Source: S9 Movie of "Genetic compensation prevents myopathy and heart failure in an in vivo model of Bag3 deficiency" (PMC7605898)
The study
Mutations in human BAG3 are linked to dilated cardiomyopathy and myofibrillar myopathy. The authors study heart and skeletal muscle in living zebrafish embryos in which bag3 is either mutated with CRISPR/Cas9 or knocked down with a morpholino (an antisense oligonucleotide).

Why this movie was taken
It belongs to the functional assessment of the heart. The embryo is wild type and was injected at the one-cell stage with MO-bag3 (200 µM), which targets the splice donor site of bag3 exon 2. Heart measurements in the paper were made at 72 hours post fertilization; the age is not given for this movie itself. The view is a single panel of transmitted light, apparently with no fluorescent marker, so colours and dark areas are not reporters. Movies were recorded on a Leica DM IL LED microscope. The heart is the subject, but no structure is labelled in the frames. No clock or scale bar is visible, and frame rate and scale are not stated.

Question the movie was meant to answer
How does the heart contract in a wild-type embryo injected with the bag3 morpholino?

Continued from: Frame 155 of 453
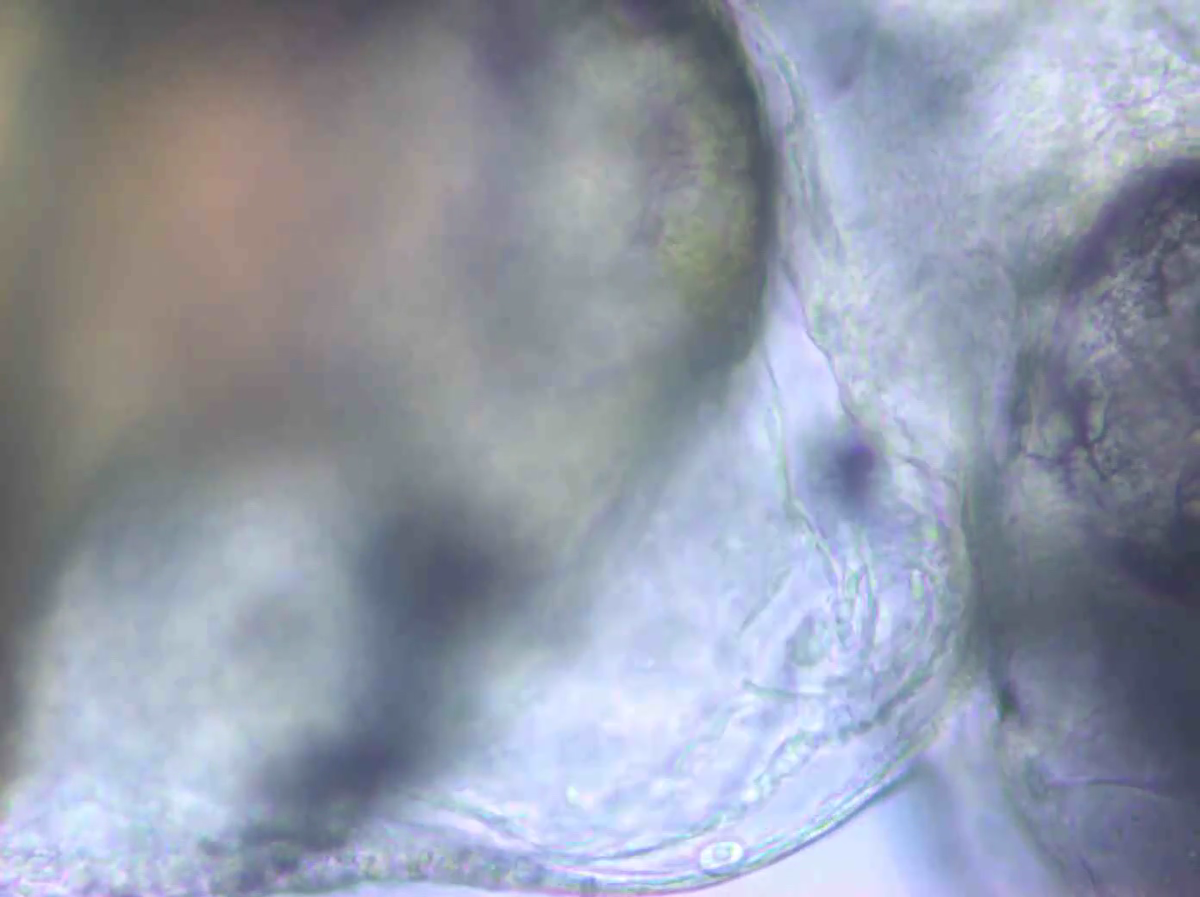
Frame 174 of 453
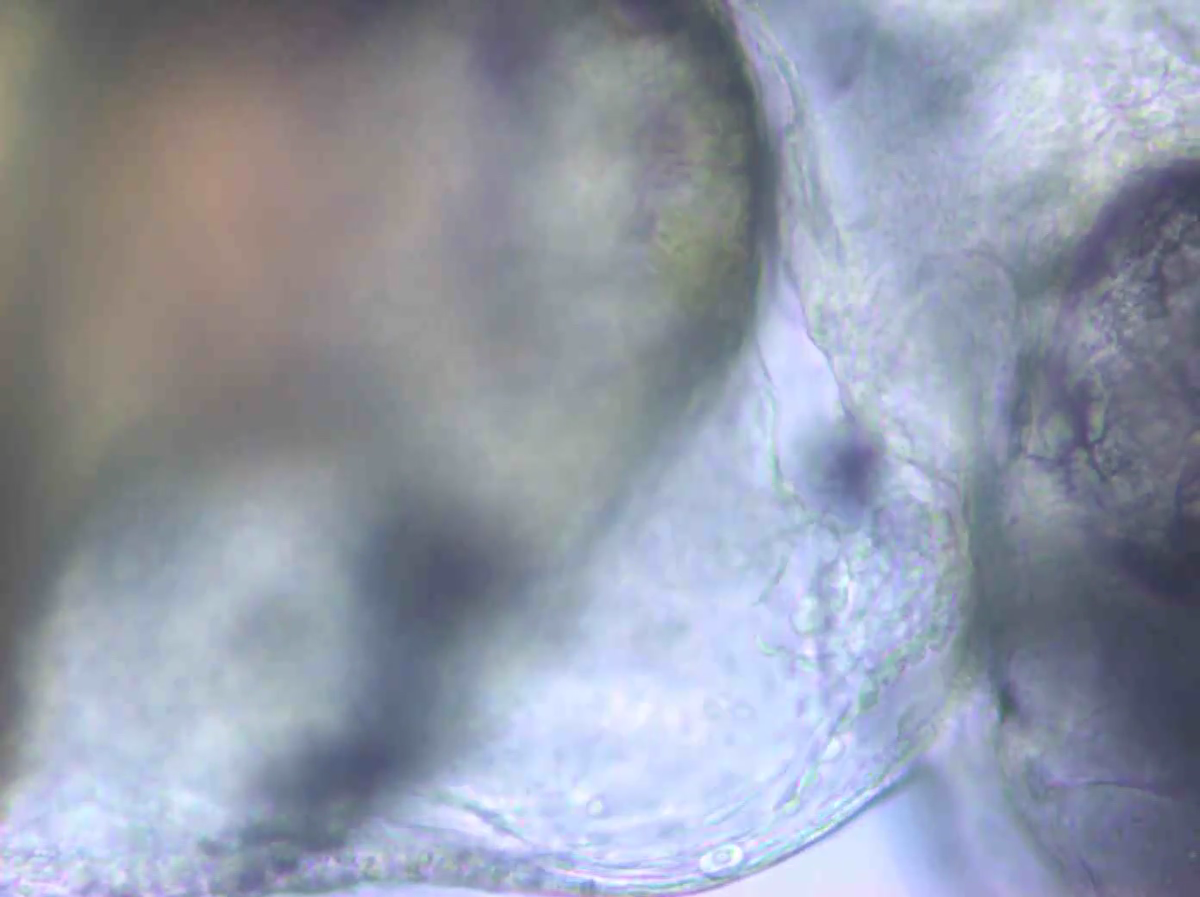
The ventricle, if the beaded wall is ventricular, goes deeper into contraction, so frame 155 caught it only partly shortened. By frame 162 the beaded wall has drawn farther toward the head, widening the fluid-filled gap beneath it, and it is held there through 174. Cross-bridge cycling in calcium-activated sarcomeres probably drives this shortening. The hold spans only two distinct images, each repeated for several frames, so it is short on the scale of the beat.

The separate folds give way to densely packed, rounded granules, as at frame 104. Their return with wall retraction favours cardiomyocytes crowding and bulging as they shorten, although concentrated blood cells or a wall rotating through focus remain possible.

The strand from the yolk now bends headward at its lower end, and the yolk-side outline has become small, while the yolk's front margin has moved back. The yolk-side compartment therefore shrinks along with or after the beaded wall, not before it. Considerable shortening persists despite the morpholino, but blood ejection remains unmeasured.

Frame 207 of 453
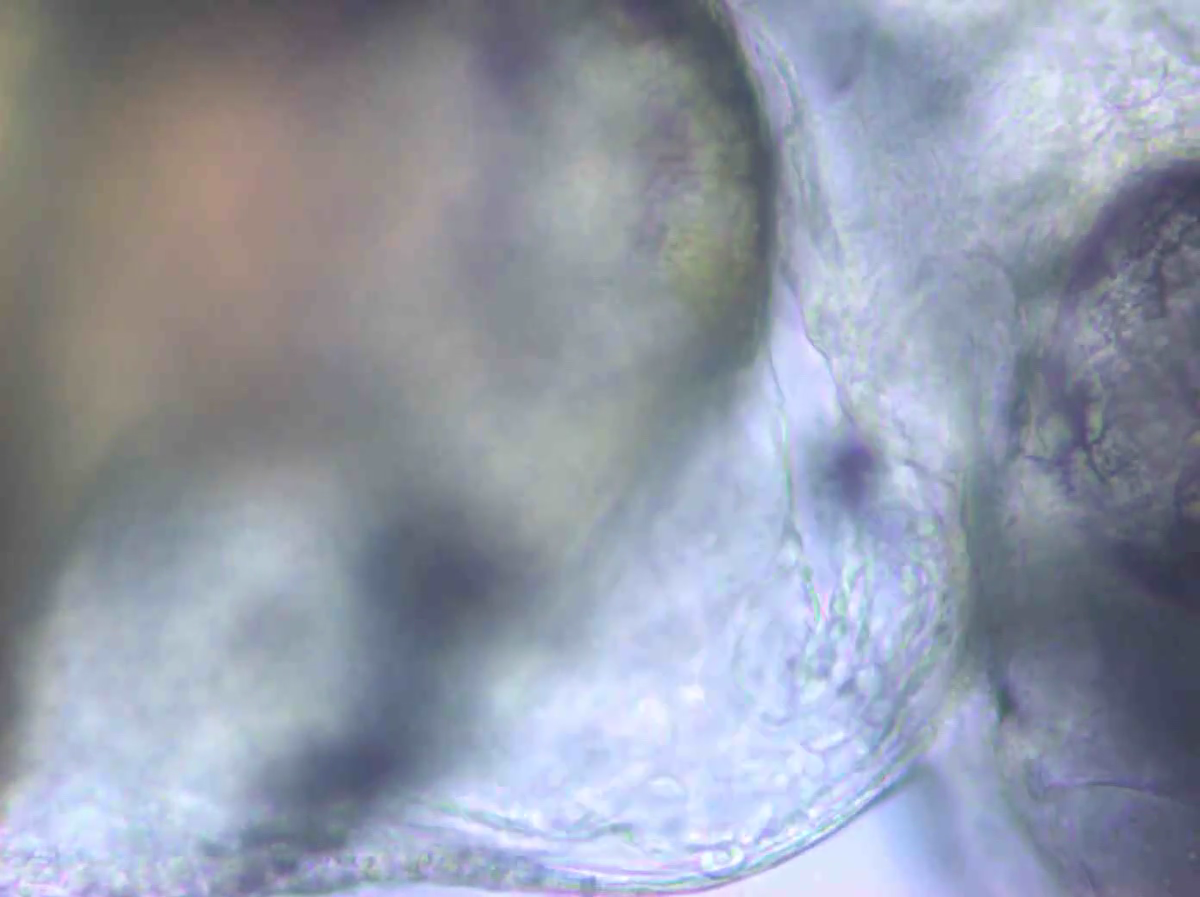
The ventricle, if the beaded wall is ventricular, relaxes again, and a thin-walled compartment on its yolk side then appears to expand. The wall has moved most of the way back toward the pericardial lining by frame 175 and creeps outward to 191, while the closed loop becomes distinct and the strand stays bent headward. By 196 a thin arch spreads from the strand toward the yolk. By 201 the strand is straight with a sharp lower corner, and by 207 it reaches deeper into the tissue, the outline bows widely toward the yolk and the beaded wall presses on the lining.

Both compartments are thus fullest together at 207, and the yolk's front margin moves headward as the strand straightens. Atrial refilling is one reading. Contraction of an atrial or inflow wall that tightens the strand and drives a last, fast filling of the ventricle fits the simultaneous fullness better, though whole-heart rocking could contribute.

The dense granules loosen into elongated folds, as they did by 141, in keeping with cardiomyocytes lengthening as calcium is cleared. Rounded profiles along the lining at 207 could be wall cells or blood cells, and they appeared at the same full stage at 84. Relaxation therefore recurs despite the morpholino, but blood flow remains unproven.

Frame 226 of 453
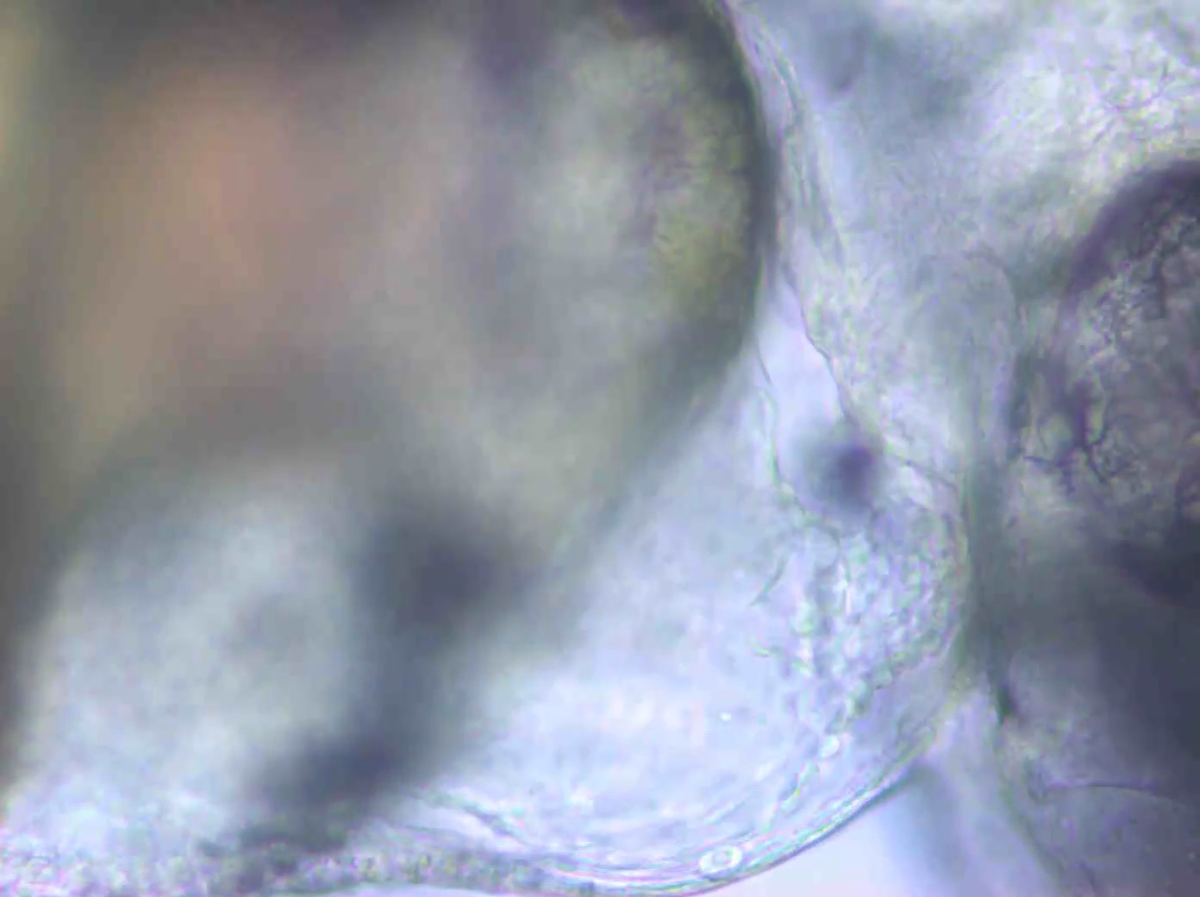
The ventricle, if the beaded wall is ventricular, contracts again, and the thin-walled compartment on its yolk side changes shape in the same step. The heart barely moves through frame 213. At 214 the beaded wall has left the pericardial lining and opened a fluid-filled gap, the strand bends headward and the oval outline has become a set of angular folds that still reach toward the yolk. By 220 the gap is widest and dense granules replace the elongated folds, and at 226 the wall is still drawn in while the yolk-side outline has shrunk.

The movie therefore does not show the yolk-side compartment emptying before the ventricle shortens. The headward bend and the wall retraction appear together, as expected if ventricular shortening, or tension released in the inflow wall, moves the junction. Any conduction delay at the canal lies in the filling step before 214 or is too short to resolve.

One ring-shaped profile stays on the lining as the heart withdraws, so it is probably a pericardial or skin cell rather than a circulating blood cell. Shortening recurs 59 frames after 155 despite the morpholino, though ejection remains unmeasured.

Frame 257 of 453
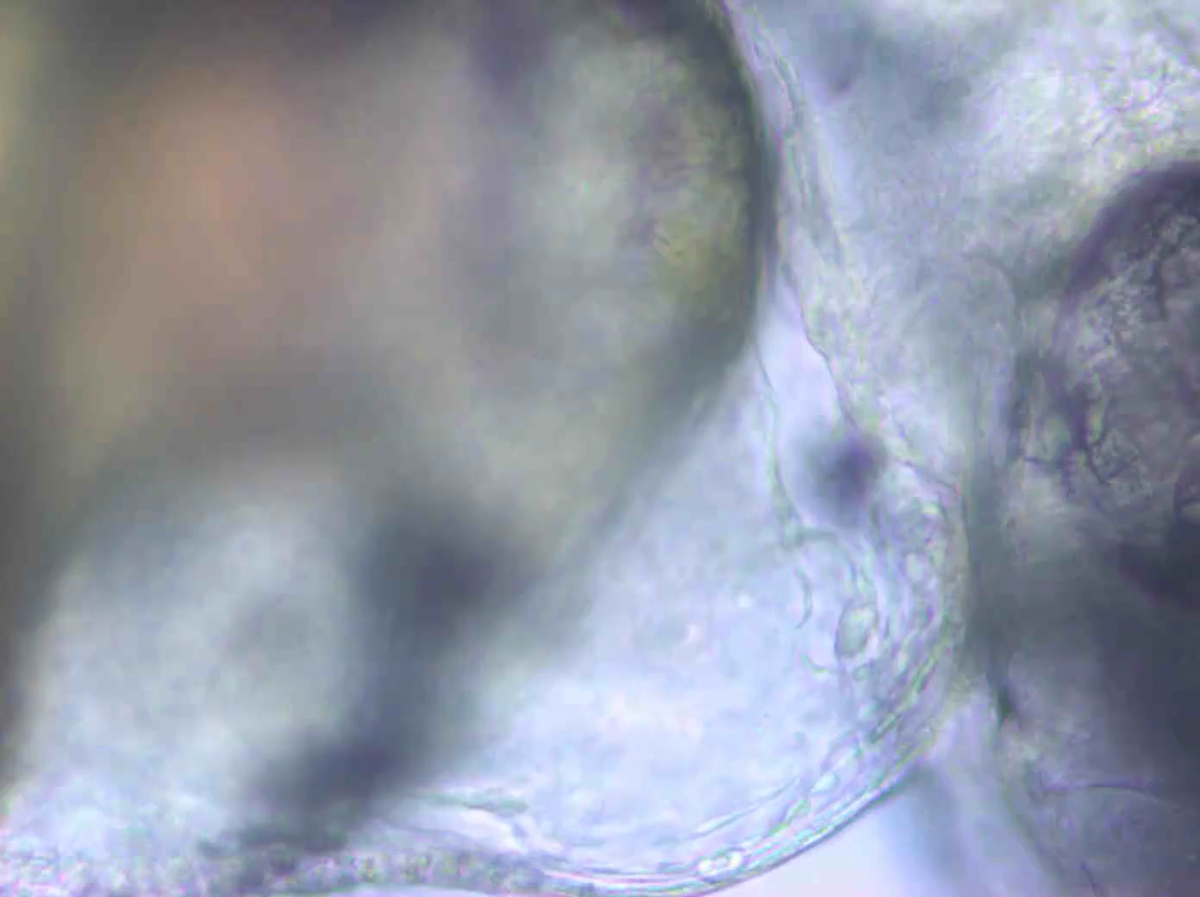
The ventricle, if the beaded wall is ventricular, relaxes first, and the thin-walled compartment beside the yolk begins to expand only afterward. The wall stays drawn in through frame 231, starts outward by 236 and lies near the pericardial lining by 241, closing most of the fluid-filled gap as the dense granules give way to elongated folds. Calcium is probably being pumped back into stores, releasing the sarcomeres so that the wall can lengthen. By 252 the bent strand has straightened to a sharp lower corner with a thin arch beside it, still present at 257, as expected if the atrium now refills or if its contraction starts to swell the canal side of the ventricle.

The order matches frames 175 to 207, so relaxation still follows a reproducible sequence despite the morpholino. The closed loop emerges as the wall relaxes, then broadens and shifts headward while the strand's corner forms toward the yolk. Their separation suggests that they do not mark one junction. The loop may be cushion tissue, but it could simply be rotating into focus, and blood passage is still not visible.

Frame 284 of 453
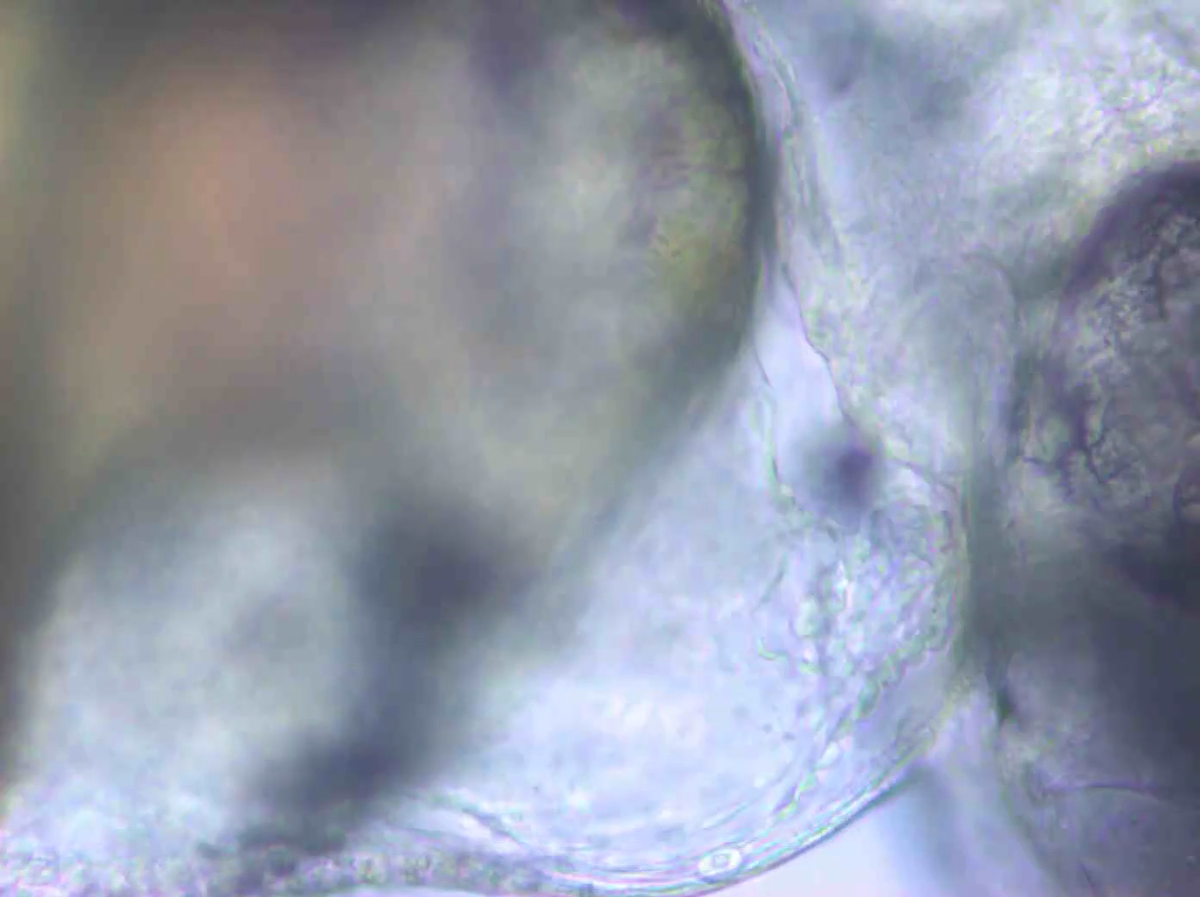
The heart completes another filling and emptying turn, with the yolk-side outline and the beaded wall, probably ventricle, reaching their fullest together. The outline spreads from the strand's corner at frame 258 to a broad oval by 265, when the beaded wall lies against the pericardial lining and the yolk's front margin has moved headward. At 271 the wall has left the lining along most of its length and a fluid-filled gap has opened, while the strand slants headward and the oval is replaced by straight, angular folds still reaching toward the yolk. The gap widens by 278 as the folds crowd headward, and by 284 dense granules fill the tissue and the yolk-side outline is small.

The first step fits atrial or inflow contraction topping up the ventricle, and the second a ventricular contraction, so the excitation probably still runs from inflow to ventricle with a delay of about one sampled image. Reading the oval as an atrium that empties first does not fit, because it is still wide when the wall retracts. Retractions first seen at 33, 91, 155, 214 and 271 are 57 to 64 frames apart, as even as sampling allows. Coordinated shortening persists despite the morpholino; ejection is still unmeasured.

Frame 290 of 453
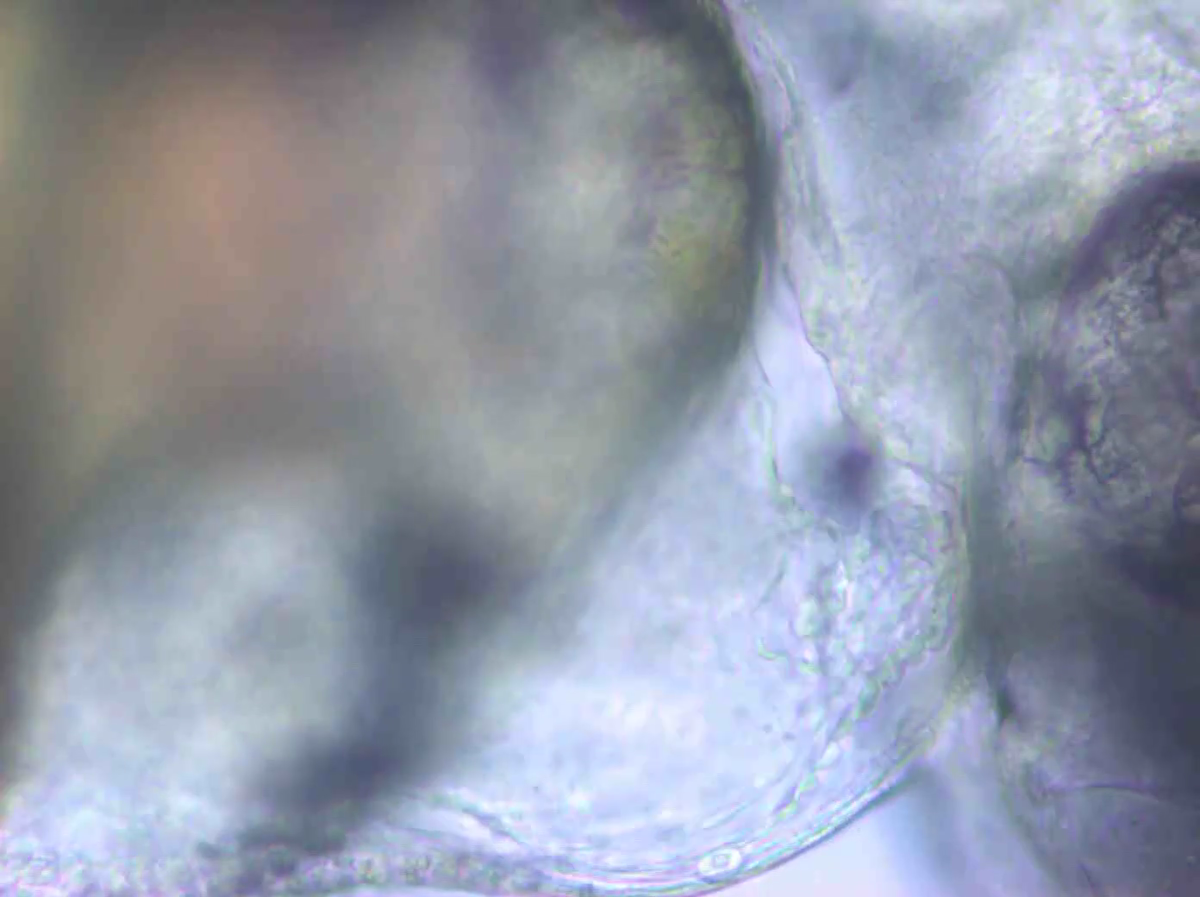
The ventricle, if the beaded wall is ventricular, shows no visible movement from its contracted state: through frame 290 the granules stay densely packed, the fluid-filled gap beside the pericardial lining stays open, and the strand from the yolk keeps its headward slant. Activated sarcomeres could be holding the wall in while calcium remains high, before pumps return it to the stores.

However, even the finest folds and granules stay in place, and earlier shape changes also came as abrupt steps between still stretches. Repeated video frames therefore probably account for much of the hold, so its length does not measure how long the ventricle stays contracted, nor does it suggest that loss of Bag3 slows relaxation. The neighbouring compartment shows no sign of refilling yet, in keeping with earlier turns, where it expanded only after the wall had moved back outward.

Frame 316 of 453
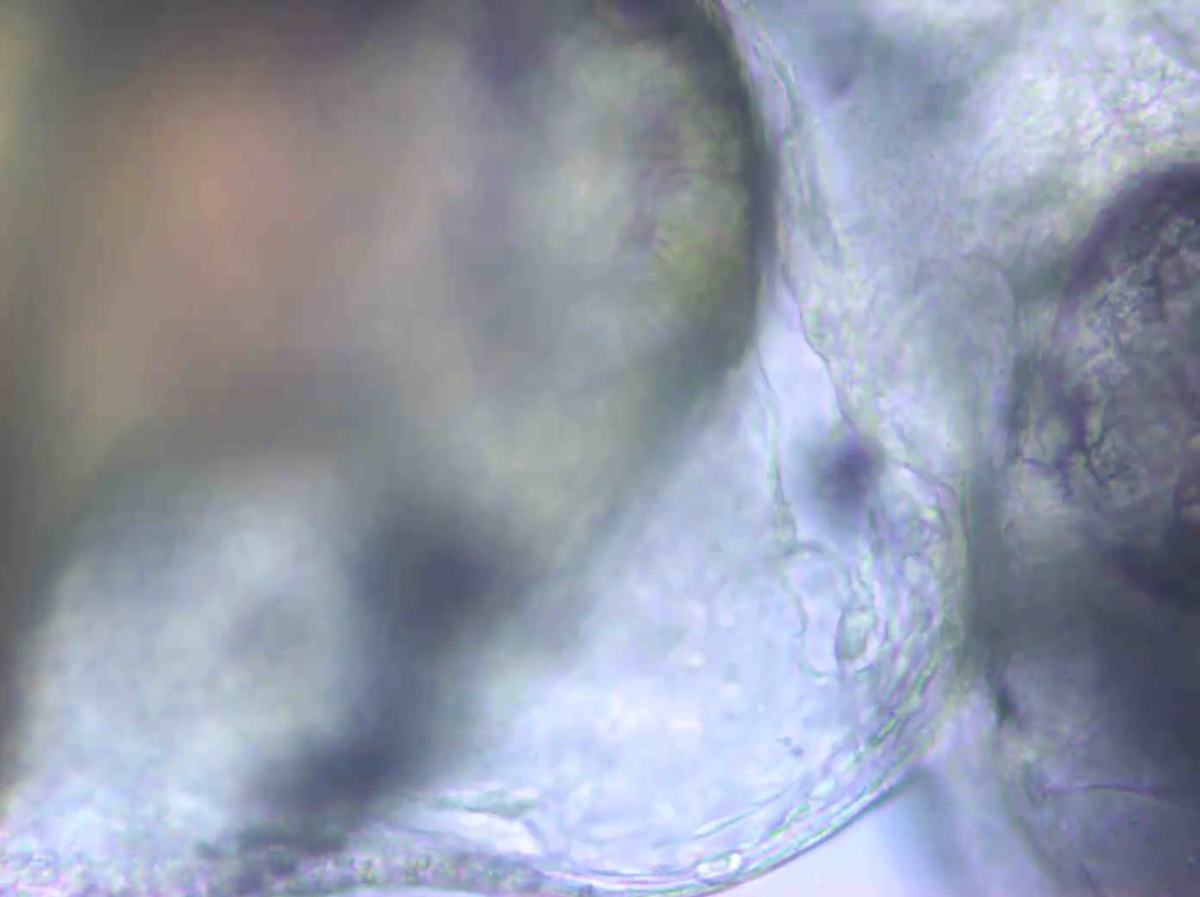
The ventricle, if the beaded wall is ventricular, now relaxes, and the thin-walled compartment beside the yolk starts to expand only later. The wall begins moving outward by frame 294 and nears the pericardial lining by 303, as the packed granules open into elongated folds and the fluid-filled gap narrows. Calcium is probably being pumped back into stores, so cross-bridges detach and cardiomyocytes lengthen. Little moves through 312, then by 316 the bent strand straightens, a thin arch spreads from its lower end and the yolk's front margin starts to move headward. An atrium refilling from the veins, or an inflow wall beginning to contract and fill the ventricle, would both look like this.

This order appears once more, with wall relaxation beginning roughly 58 frames after 236, which supports a regular, coordinated rhythm despite the morpholino. The closed loop barely moves while the strand straightens, supporting frame 257's view that they are separate structures; the loop may be cushion tissue. No blood cells can be followed, so filling is inferred from wall shape alone.

